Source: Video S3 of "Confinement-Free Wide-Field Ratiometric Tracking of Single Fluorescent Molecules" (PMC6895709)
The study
The authors present solution wide-field imaging (SWiFi), in which a TIRF microscope lit just below the critical angle films single fluorescent molecules diffusing in solution, without tethering or confinement. They test it on DNA standards, dyes, Holliday junctions, nanodiamonds and a protein-DNA complex.

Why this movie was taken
It belongs to the protein-DNA test. There are no cells. A 65-bp promoter DNA (LacCons+2) carrying the dye ATTO647N was incubated with unlabelled RNA polymerase (RNAP) holoenzyme for 20 min at 37°C, then diluted to 100 pM DNA in imaging buffer. The companion movie shows the DNA alone. Only the DNA is labelled, so a bright spot or smear above the grainy background reports DNA, whether or not RNAP is bound. Single greyscale panel; exposure 5 ms, illumination 350 mW, playback 1/8 of actual speed; no printed clock. About half the file's frames are repeats. White scale bar 5 µm.

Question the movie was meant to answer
How do single labelled promoter DNA molecules look and move in solution after incubation with RNAP?

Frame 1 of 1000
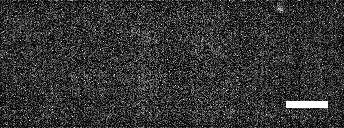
The system is taken, on file order alone, to be a purified transcription-initiation mixture: short promoter DNA and the enzyme that reads it, diffusing freely in buffer. RNAP holoenzyme is the core polymerase plus a sigma factor, which recognises the promoter's -10 and -35 elements. From other work, at 37°C the enzyme binds there and melts about a turn of the helix around the start site, forming an open complex that can outlast dilution; at the related lacUV5 promoter it lasts about an hour (PMC5778504). The 65-bp DNA is only about 22 nm long, while bacterial holoenzyme is roughly 450 kDa, so bound DNA should diffuse more slowly than free DNA. The movie probes that difference through the dye on the DNA; RNAP itself is invisible.

Here one DNA molecule probably lies in focus, giving a compact patch about 1 µm across at the upper edge. At several tens of µm²/s, a typical value for DNA this short, a molecule would wander about 0.7 µm along each axis in 5 ms, so thermal motion could account for the patch's breadth. No other molecule stands clear of the grain, and the close-up's central speck could be noise. At 100 pM, about 40 molecules are expected per micron of depth, so most are probably too blurred or dim to see. One frame cannot tell bound DNA from free.

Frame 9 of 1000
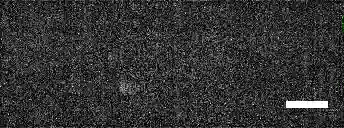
Promoter DNA molecules are turning over in the focal slice, as expected for untethered molecules. The first one is lost within about 5 ms, a compact spot then appears on the opposite side about 24 µm away, and now a broader, dimmer patch up to 2 µm across lies roughly 3 µm from that second position. With about half the frames repeated, the interval probably spans only about 20 ms, during which DNA diffusing at several tens of µm²/s typically moves one or two microns. The 24 µm separation therefore means a different molecule. The 3 µm step is also long for about 10 ms, and nothing clear shows in the exposure between, so the patch is more likely a third molecule than the second one moved.

Molecules also diffuse in depth, probably crossing the in-focus layer within a few exposures. The patch spreads somewhat beyond what motion in one exposure should produce, so this DNA is probably out of focus. Its breadth need not mean faster, RNAP-free DNA; binding remains undetermined.

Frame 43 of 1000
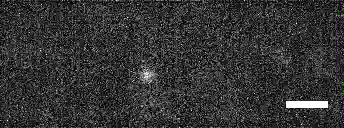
Promoter DNA keeps passing in and out of view, with no molecule staying put, so there is no sign of DNA stuck to the glass. Over roughly 85 ms, three DNAs first show together about 10 ms in, some 3.5 to 10 µm apart. Isolated faint spots then alternate with almost none, before about three dim DNAs show at once. One of these can probably be followed for three exposures, in steps of about 1 µm each, which free DNA or, less readily, RNAP-bound DNA could make.

Finally the brightest molecule so far appears. The nearest spot 5 ms earlier lay over 4 µm away, beyond likely reach, so it probably diffused in from above or below. A faint patch about 16 µm away could be one of the dim DNAs, having moved about 2 µm in some 15 ms.

The bright molecule has a concentrated core and a halo nearly 2 µm across. Good focus and strong illumination probably explain its brightness; slower, RNAP-bound motion would concentrate its light, but two overlapping DNAs are also possible. Its halo also weakens the earlier inference: a 2 µm spread alone does not show that DNA is out of focus.

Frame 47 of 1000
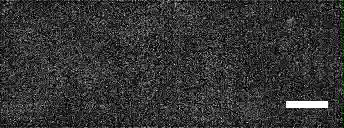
Promoter DNA diffuses far enough between exposures to be followed briefly before it is lost, which is how untethered DNA should behave. The bright molecule probably takes one step of about 1.5 µm, keeping its brightness and compact core, and is undetectable in the current frame. If the step took about 5 ms, it is on the long side for DNA this short and somewhat longer than expected with RNAP attached. That leans weakly toward free DNA, but a single random step cannot identify the complex.

Two independently diffusing DNAs would probably have separated, so the still-single patch weakens my earlier overlap idea. The loss probably took only an exposure or two. Diffusion out of the focal layer could explain it, as could ATTO647N blinking or bleaching. Dye loss would not mean that RNAP had released the DNA.

The faint spot now near the far side lies over 4 µm from the earlier faint patch, too far for one likely track, so it is probably another DNA.

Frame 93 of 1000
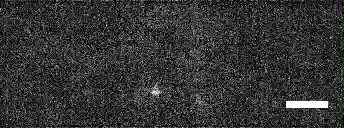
Promoter DNA continues to exchange through the focal layer, and a bright molecule now drifts into good focus and strong light. Over roughly 115 ms, the field shows almost no clear DNA for the first 60 ms or so, then several dim patches. About 30 ms before the end, one compact, bright DNA appears and is lost within an exposure. The current bright DNA lies nearly 11 µm from it, too far for one molecule. A fainter DNA, probably separate, lies about 5 µm away.

A small, faint spot lay only about 0.8 µm from this site 5 ms earlier. The same DNA was therefore probably already there, slightly out of focus, and came into focus in one step that free or RNAP-bound DNA could make. A newcomer is less likely.

The molecule's core is about 1 µm wide, with a short, weaker arm on one side. That uneven shape probably records its random path during the 5 ms exposure, with more time spent near the core, though noise could contribute. RNAP would perhaps halve the diffusion coefficient, narrowing the blur only about 1.4-fold, too little to identify bound DNA from one image.

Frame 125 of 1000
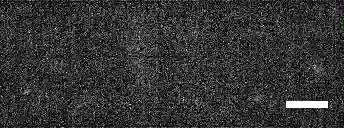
Promoter DNA molecules still pass through the focal layer one by one. Over roughly 80 ms, two more bright ones come and go, separated by moments with little or no detectable DNA, and only about three faint spots remain.

The first appears about 2.7 µm from the previous bright molecule, some 25 to 30 ms later. Free or RNAP-bound DNA could diffuse that far, but the signal was lost in between, so identity is uncertain. Its patch is stretched to about 2.3 by 1.4 µm, brightest at one end. The DNA may have wandered along that axis during the exposure and lingered at the bright end, though defocus or a second overlapping DNA could also contribute.

The second has a core near 1 µm and lies about 5.5 µm from the first, too far for a likely single track. One of the remaining spots could be an earlier faint DNA moved about 2.3 µm. The difference in patch shape needs no change in RNAP binding, because single random paths vary this much.

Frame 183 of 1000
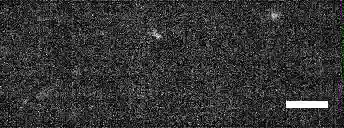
Promoter DNA molecules enter the visible layer at irregular intervals, as expected when each diffuses independently. Over roughly 145 ms, a compact bright DNA gives way to faint patches, two compact DNAs then show at once over 25 µm apart, and a nearly empty field follows. Now two bright molecules show at once, about 14 µm apart and therefore different DNAs. Chance arrivals explain such gaps and pairs without any change in binding. From other work, open complexes often last minutes or longer, so this turnover probably reflects diffusion, perhaps with dye blinking, rather than RNAP release.

Short tracks also appear. One DNA near the upper edge steps about 1 µm in 5 ms. Another, near the lower edge, shows in the current exposure and the two before it, in steps of about 0.4 and 1.2 µm, and has now dimmed. It never faded out between, and its last step is too long for a stuck molecule, so diffusion is the likelier reading.

The two bright DNAs share an exposure yet differ: one is roundish, about 1 µm across, the other stretched diagonally to about 1.4 µm. Different random paths or depths could explain this, so neither shape identifies bound RNAP.

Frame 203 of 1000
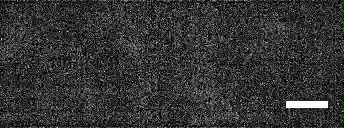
The labelled promoter DNA continues to diffuse through the focal layer, and one of the brightest molecules so far comes and goes just before the field falls back to weak haze. Over roughly 50 ms, both earlier bright DNAs vanish within about 5 ms, and for some 35 ms only dim DNA is visible. One faint spot may step about 1.8 µm in 10 ms, as free or RNAP-bound DNA could.

A very bright, compact DNA about 1 µm across then appears for a single exposure. A faint spot lay about 1.5 µm away 10 ms earlier, so it may have come in from out of focus. In the next exposure it is gone, and a different compact DNA shows about 10 µm away near the upper edge. Exit from focus within 5 ms is fast but possible for diffusing DNA; blinking or bleaching would look the same.

The current frame holds only weak, broad patches about 2 to 3 µm across. These are probably DNAs above or below focus, though uneven background could contribute. The absence of sharp spots therefore need not mean that DNA is scarce or that RNAP has let go. The lower-edge DNA shifted about 0.7 µm and then faded, further weakening the case for sticking.

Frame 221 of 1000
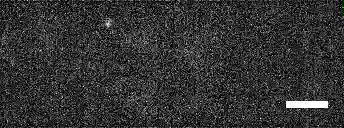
Promoter DNA reappears in focus after the lull, supporting the view that the empty field did not mean loss of DNA. Over roughly 45 ms, a dim patch near the upper edge gives way to a weak one near the lower edge. A compact DNA then appears, is undetected for one exposure while a bright two-lobed patch shows over 10 µm away, and a dimmer DNA then lies about 1.4 µm from the compact one's place. In the current exposure a compact spot is 1.2 µm from that dimmer one, and so within about 0.5 µm of where the first lay.

This is probably one DNA that wandered out and back within about 15 ms, drifting in depth on the way. Its small net displacement is therefore a chance return after steps of over 1 µm. It shows neither sticking nor RNAP slowing, and the steps suit free DNA slightly better than bound.

The dim upper-edge patch also recurs within about 0.5 µm some 30 ms later, so brief sticking with blinking is not excluded there.

The lobes lie about 1.3 µm apart: one DNA may have lingered at two points along its path, or two DNAs passed close together.

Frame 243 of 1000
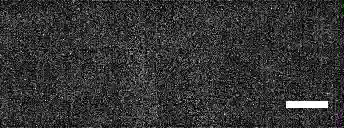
Promoter DNA leaves the visible layer faster than bright newcomers replace it, so the field ends with only weak, diffuse signal. Over roughly 55 ms, the compact DNA fades first: 5 ms on, only a faint spot lies about 1.5 µm from its place, then nothing. That again favours free diffusion over sticking, although dye bleaching could also end the signal.

A streaked DNA then shows over 6 µm away, so probably a different molecule, and moves about 0.7 µm in 5 ms as it spreads into a patch about 2 µm wide. About 10 ms later a smaller spot lies 2 µm from it, and in the next exposure that spot brightens in place and stretches to about 2.3 µm. These may be one DNA seen for some 20 ms with a short lapse; the steps are possible for free or RNAP-bound DNA.

A second compact DNA shows at the same moment, 7 µm away and therefore separate. Both are lost 5 ms later, and only faint spots follow, mostly too far apart to link. A pause of one exposure followed by loss cannot show whether RNAP is bound.

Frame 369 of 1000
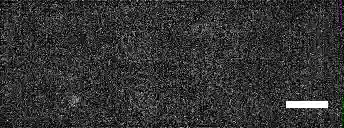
Promoter DNA remains mobile and is steadily resupplied to the illuminated layer: over roughly 315 ms, about a quarter of the exposures hold a clear molecule, each usually lost in the next. The two brightest are compact, about 1 to 1.3 µm wide. The first was probably present 5 ms earlier as a dimmer spot 1.6 µm away, a long step but possible for free DNA, less likely with RNAP attached. Dye loss or exit from focus would end such sightings equally well.

The second bright DNA appears about 90 ms later only 0.4 µm from the first. Nothing clear holds that site in between, and free DNA would typically travel about 4 µm across the field in that time. Brief sticking with dye blinking is possible, but among so many arrivals a coincidence is likelier.

Another DNA now shows, dimmer and roughly 1.5 µm wide. At 100 pM, neighbours lie about 2.5 µm apart on average, so identities mix once sightings are more than a few exposures apart. The quiet exposures between arrivals show neither a fall in DNA nor a change in RNAP binding.

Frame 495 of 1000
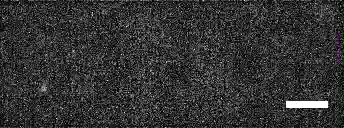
Promoter DNA keeps arriving in the focal layer singly or in chance clusters, with no lasting fall in supply. Over roughly 315 ms, about a quarter of the exposures hold a clear DNA. One can probably be followed for four exposures, in steps of about 0.2, 1.1 and 0.4 µm, brightening as it goes. Such a range is ordinary for one diffusing molecule, so the short steps alone do not show RNAP. A little later three DNAs show at once, 4 to 14 µm apart, and all are undetectable about 50 ms on.

The trio share one exposure, yet the brightest has a core under 1 µm while its nearest neighbour spreads to nearly 2 µm. RNAP on the compact one could sharpen it slightly, but focus and random paths remain sufficient explanations.

The current DNA lies about 0.5 µm from a compact one seen some 210 ms earlier, and weaker spots showed within about 0.4 µm of the current site twice in between. A stuck, blinking DNA is therefore possible, but most exposures show nothing there, and repeated coincidence in a favourably lit or focused part of the field remains plausible.

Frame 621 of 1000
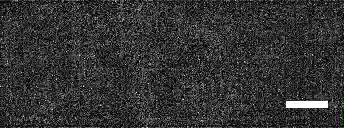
Promoter DNA now gives the longest followable passages so far, which show directly that it wanders rather than sits. Over roughly 315 ms, the previous compact DNA persists for two more exposures, stepping about 0.4 and then 0.75 µm, and is lost. That movement weakens the case for a stuck molecule at its site.

Near the lower edge, one DNA is then probably followed for four exposures, and about 25 ms after it is lost, one close to the same place for five. They may even be the same molecule. Their seven steps all measure about 0.9 to 1.5 µm in 5 ms, with changes of direction. RNAP-bound DNA should step about 0.6 µm on average, so these tracks lean toward fast, RNAP-free molecules, although a wrong link or poor localisation of dim spots would lengthen the steps.

A lull of about 45 ms with no clear DNA follows, and then arrivals resume. The last is a bright DNA that stays within about 0.2 µm for two exposures as it brightens, before the current empty one. Such gaps are what independent arrivals produce. RNAP release would leave the dye on the DNA, so it would not by itself empty the field.

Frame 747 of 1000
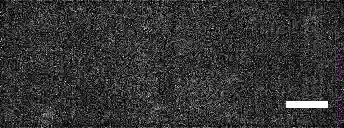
Promoter DNA keeps reaching the focal layer at a steady rate, so dye bleaching is not visibly thinning the field. Over roughly 315 ms, two bright DNAs appear together within about 5 ms of the last, empty view, some 4.4 µm apart and therefore separate. One remains as a dimmer spot about 0.6 µm away 5 ms later, a step that free or RNAP-bound DNA could make; the other is no longer near its place, unless it jumped an improbable 3 µm.

Clear DNAs then come and go in about a fifth of the exposures, with no gap much beyond 30 ms, as chance arrivals predict. Most last a single exposure, too short to reveal how fast they move. The current patch, about 1.5 µm wide near the lower edge, was already present 5 ms earlier about 0.6 µm away, so it is probably one DNA being followed briefly.

No clear spot holds its place for long, giving no sign of sticking. The compact DNAs could carry RNAP, but good focus or a short random path would sharpen them equally well.

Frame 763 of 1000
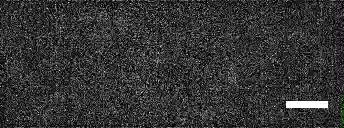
Promoter DNA now gives the brightest passage so far, with two or three compact sightings in a row. Over roughly 40 ms, the patch near the lower edge shifts about 0.8 µm and is lost, and fainter DNAs come and go. A small, compact spot then appears, a broader, brighter patch lies about 1.5 µm from it 5 ms later, and the very bright DNA follows in the next exposure, 2.4 µm from that patch but only 1 µm from the small spot.

One DNA could make the first step, but 2.4 µm in 5 ms is very long for DNA this short, more so with RNAP attached. The brightest molecule is therefore probably a newcomer, or the small spot returning to focus while the middle patch was another DNA. It gives nearly twice the light of the patch before it and spreads over about 1.2 by 2 µm, tapering at one end; a better-lit path or two overlapping DNAs could explain this. RNAP itself adds no light, so this brightness does not report binding.

The bright DNA is lost by the current frame. A faint patch 2.6 µm away is unusually far for 5 ms, so it is probably another molecule.

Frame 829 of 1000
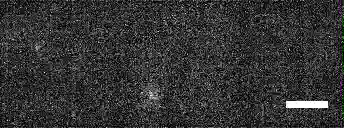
Promoter DNA is still being resupplied to the focal layer by diffusion, so neither bleaching nor loss to surfaces has visibly depleted it this late in the recording. Over roughly 165 ms, two bright DNAs appear about 20 ms and 6 µm apart. That is about three times the typical travel of free DNA, so they are probably different molecules. Dimmer DNAs follow, then about 35 ms with little clear signal.

One DNA then probably enters focus gradually: over four exposures a faint spot becomes a bright, compact one, in steps of about 1.1, 1.5 and 1.8 µm. These are long for RNAP-bound DNA and on the long side for free DNA, so a fast, unbound molecule is favoured if the links are right.

The current bright DNA lies almost 3 µm from the last of these 5 ms later, so it is probably a newcomer; a small, faint one lies over 14 µm away. The bright DNA's core sits in a halo roughly 2.5 µm wide. The molecule perhaps crossed the focal plane during the exposure, sharp for part and blurred for the rest, though a second DNA could contribute. Such depth motion adds to the blur, so its shape does not reveal RNAP.

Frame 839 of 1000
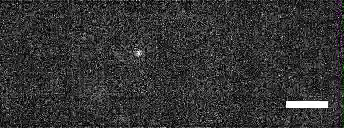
Promoter DNA again exchanges through the focal layer, and one molecule probably stays visible long enough to record a short diffusive step. Over roughly 25 ms, the earlier bright DNA gives way within about 5 ms to a broad, weak haze near its former site, as if the molecule had left focus, though other out-of-focus DNAs could contribute.

A compact DNA then appears almost 6 µm away, about three times the typical travel of free DNA in some 17 ms, so it is probably a newcomer. Roughly 5 to 10 ms later, a brighter, rounder spot lies about 1.3 µm from it. Free DNA would typically travel about that far, and the step is only slightly long for RNAP-bound DNA, so one molecule is likely but its binding state is open.

The first image is streaked to about 1.7 µm, the second only about 1 µm across. If they are one molecule, its random path and depth changed the blur without any need for RNAP to bind or leave.

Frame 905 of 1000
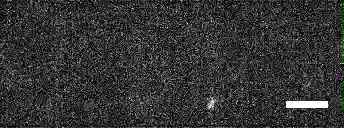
Promoter DNA keeps exchanging through the focal layer, and a new bright molecule arrives after a nearly empty view. Over roughly 165 ms, the compact DNA is lost within about 5 ms, and dim, well-separated DNAs follow, some too far apart to be one molecule.

Midway, a bright, compact DNA shows in two successive exposures about 2.3 µm apart, with a dimmer spot 1.2 µm further on. If this is one molecule, its first step is long even for free DNA and very unlikely with RNAP attached; two DNAs crossing focus in turn would look the same. A different DNA then appears near the upper edge, and later one steps about 0.6 µm in 5 ms as it brightens, which free or RNAP-bound DNA could do. Such a spread of step lengths is what random motion gives, so no single step identifies the complex.

The current molecule lies over 4 µm from that last one some 10 ms later, so it is probably a newcomer. It spreads over about 1 by 1.5 µm, as one random path in 5 ms could produce. Only many such passages, compared with DNA alone, could reveal RNAP's slowing.

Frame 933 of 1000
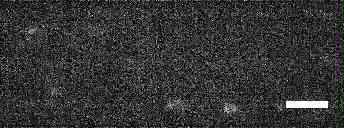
Promoter DNA refills the focal layer after a long lull, as occasionally happens when molecules arrive independently. Over roughly 70 ms, the bright DNA is lost within about 5 ms, and only weak haze and faint spots show for some 60 ms, among the longest gaps in the recording so far. A dim DNA then appears, and in the next exposure at least four show together, the neighbouring ones about 7 to 14 µm apart and therefore separate molecules. In 5 ms, free DNA would typically move about 0.7 µm in depth, enough for several near the edge of focus to enter it without any RNAP event. The background light hardly changes, so a surge of illumination does not explain the cluster.

The brightest, about 1.5 µm wide, lies some 2.1 µm from the lost DNA. Either free or RNAP-bound DNA could travel that far in 70 ms, but the long gap makes a newcomer at least as likely. Its neighbour spreads to about 2 µm and is dimmer, probably reflecting depth or random path rather than binding.

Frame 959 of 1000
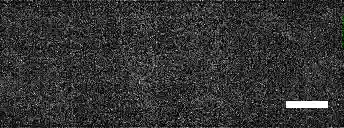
Promoter DNA drains from the focal layer as quickly as it filled it, so the cluster was a chance gathering rather than a lasting rise in supply. Over roughly 65 ms, the four DNAs give way within about 10 ms to two dim patches. One lies about 2.2 µm from the broader of the bright neighbours, a long step that free DNA would make more readily than RNAP-bound DNA; the other is some 4 µm from the nearest, so probably a newcomer. Two small, faint spots later appear together about 7 µm apart and are lost.

A dim DNA then shows about 0.7 µm from the first of those patches, some 45 ms on. Nothing clear held that site in between, so blinking while stuck is possible, but a coincidental arrival is likelier.

No compact DNA remains now. Weak central haze recurs in much the same area over several exposures, too stationary for one free molecule, so uneven illumination or many out-of-focus DNAs probably produce it. Some earlier haze that I assigned to single DNAs may share that origin.

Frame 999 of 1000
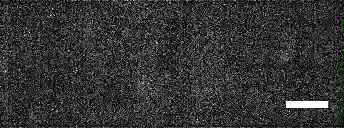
Promoter DNA ends the recording as it began, passing briefly through the focal layer, so the supply of mobile, dye-labelled molecules has not visibly run out. Over roughly 100 ms, the first 55 ms or so hold only dim DNA. A compact, bright DNA then shows for one exposure, and about 15 ms later a bright one appears with two dimmer companions, 3 and 13 µm away and therefore probably separate. All are lost within a few exposures. The dim patch now visible lies too far from the other recent faint spots for a likely single track.

Weak central haze returns, and it matches a fixed brighter band in the background, so much of it is probably uneven light, with out-of-focus DNA adding to it.

Pooled over the recording, successive positions that link more often than chance differ by about 0.85 µm along each axis (roughly 0.7 to 1.0). A 5 ms interval should give about 0.45 µm for RNAP-bound DNA and 0.55 µm for free DNA. These molecules therefore move faster than RNAP-bound DNA should, and probably faster than free DNA, which gives no support to slowing by RNAP and puts the sample's identity in doubt.

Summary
RNAP holoenzyme recognises promoter DNA and, from other work, melts it into a long-lived open complex. If the file is correctly matched, only the DNA carries dye, so the movie reports DNA motion, with RNAP invisible. Times are estimates, allowing for repeated frames: about 2.5 s in all.

Throughout, single molecules diffused into the thin visible layer, lasted an exposure or two, then left or went dark. One lay at the upper edge at the start, and an unusually bright one probably stepped about 1.5 µm near 0.11 s. Two bright ones shared the field at about 0.46 s. The longest probable tracks, four and five exposures with steps near 1 µm, came at 1.32–1.38 s. Bright passages followed near 1.55, 1.9 and 2.07 s, and at least four molecules showed together near 2.33 s. The longest quiet spells lasted only about 60–65 ms. Faint signal remained at 2.5 s.

About a quarter of exposures held a clear molecule, and the counts vary as chance arrivals should. No lasting depletion was visible, so diffusion from the surrounding solution probably replaced lost or bleached molecules. No RNAP binding or release could be seen.

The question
The movie answers this partly. The labelled molecules appear as brief, roughly 1–2.5 µm spots or smears, because they move in three dimensions during each 5 ms exposure. Frames 1, 183, 369 and 829 show compact, stretched and haloed forms; frames 203 and 999 show weak haze. Most probable steps are about 0.4–1.8 µm.

The movie does not show which molecules carry RNAP, and its pooled steps do not show slowing. Linked positions in successive exposures differ by about 0.85 µm along each axis (0.7–1.0). Simulated molecules give about 0.45 µm at 35 µm²/s, a guess for RNAP-bound DNA, 0.55 µm at 57, a guess for free DNA, and 0.8 µm at 111. The same measurement gives about 0.51 and 0.36 µm in the two companion movies, which share one frame format, if their interval and scale are the same. This file is therefore the fastest of the three, the opposite of what RNAP binding predicts. The file order may be reversed: these could be Cy3B molecules in glycerol, for which the study reports 111 µm²/s, and the two companions the DNA pair. That is probable rather than proven, because companion exposure times were not available and the spots here are dim. If so, nothing in these notes about promoter DNA or RNAP applies.

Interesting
1. Molecules reappeared near an earlier site after a dark gap (frames 299 and 335; 411 to 495; 937 and 955). At gaps of 35–125 ms, returns within 0.7 µm are about 1.5 times as frequent as chance. Brief surface sticking with dye blinking is possible, but visible tracks kept moving. Confidence in sticking is low. Test by changing surface passivation and the photostabilising buffer.

2. Molecules in one exposure differed in spread (frames 183, 433). A mixture of free and RNAP-bound DNA could contribute, but depth and random paths suffice. The differences are fairly clear; their link to binding is weak. Test with an RNAP titration, a mutated promoter and a second label on RNAP.

3. A few patches were unusually bright or two-lobed (frames 45, 217 and 761). They could be overlapping molecules or, speculatively, several DNAs held in an RNAP aggregate, although lobes 1.3 µm apart are too distant for one small complex. Confidence in aggregation is very low. Test with two-colour coincidence, brightness distributions and different salt concentrations.

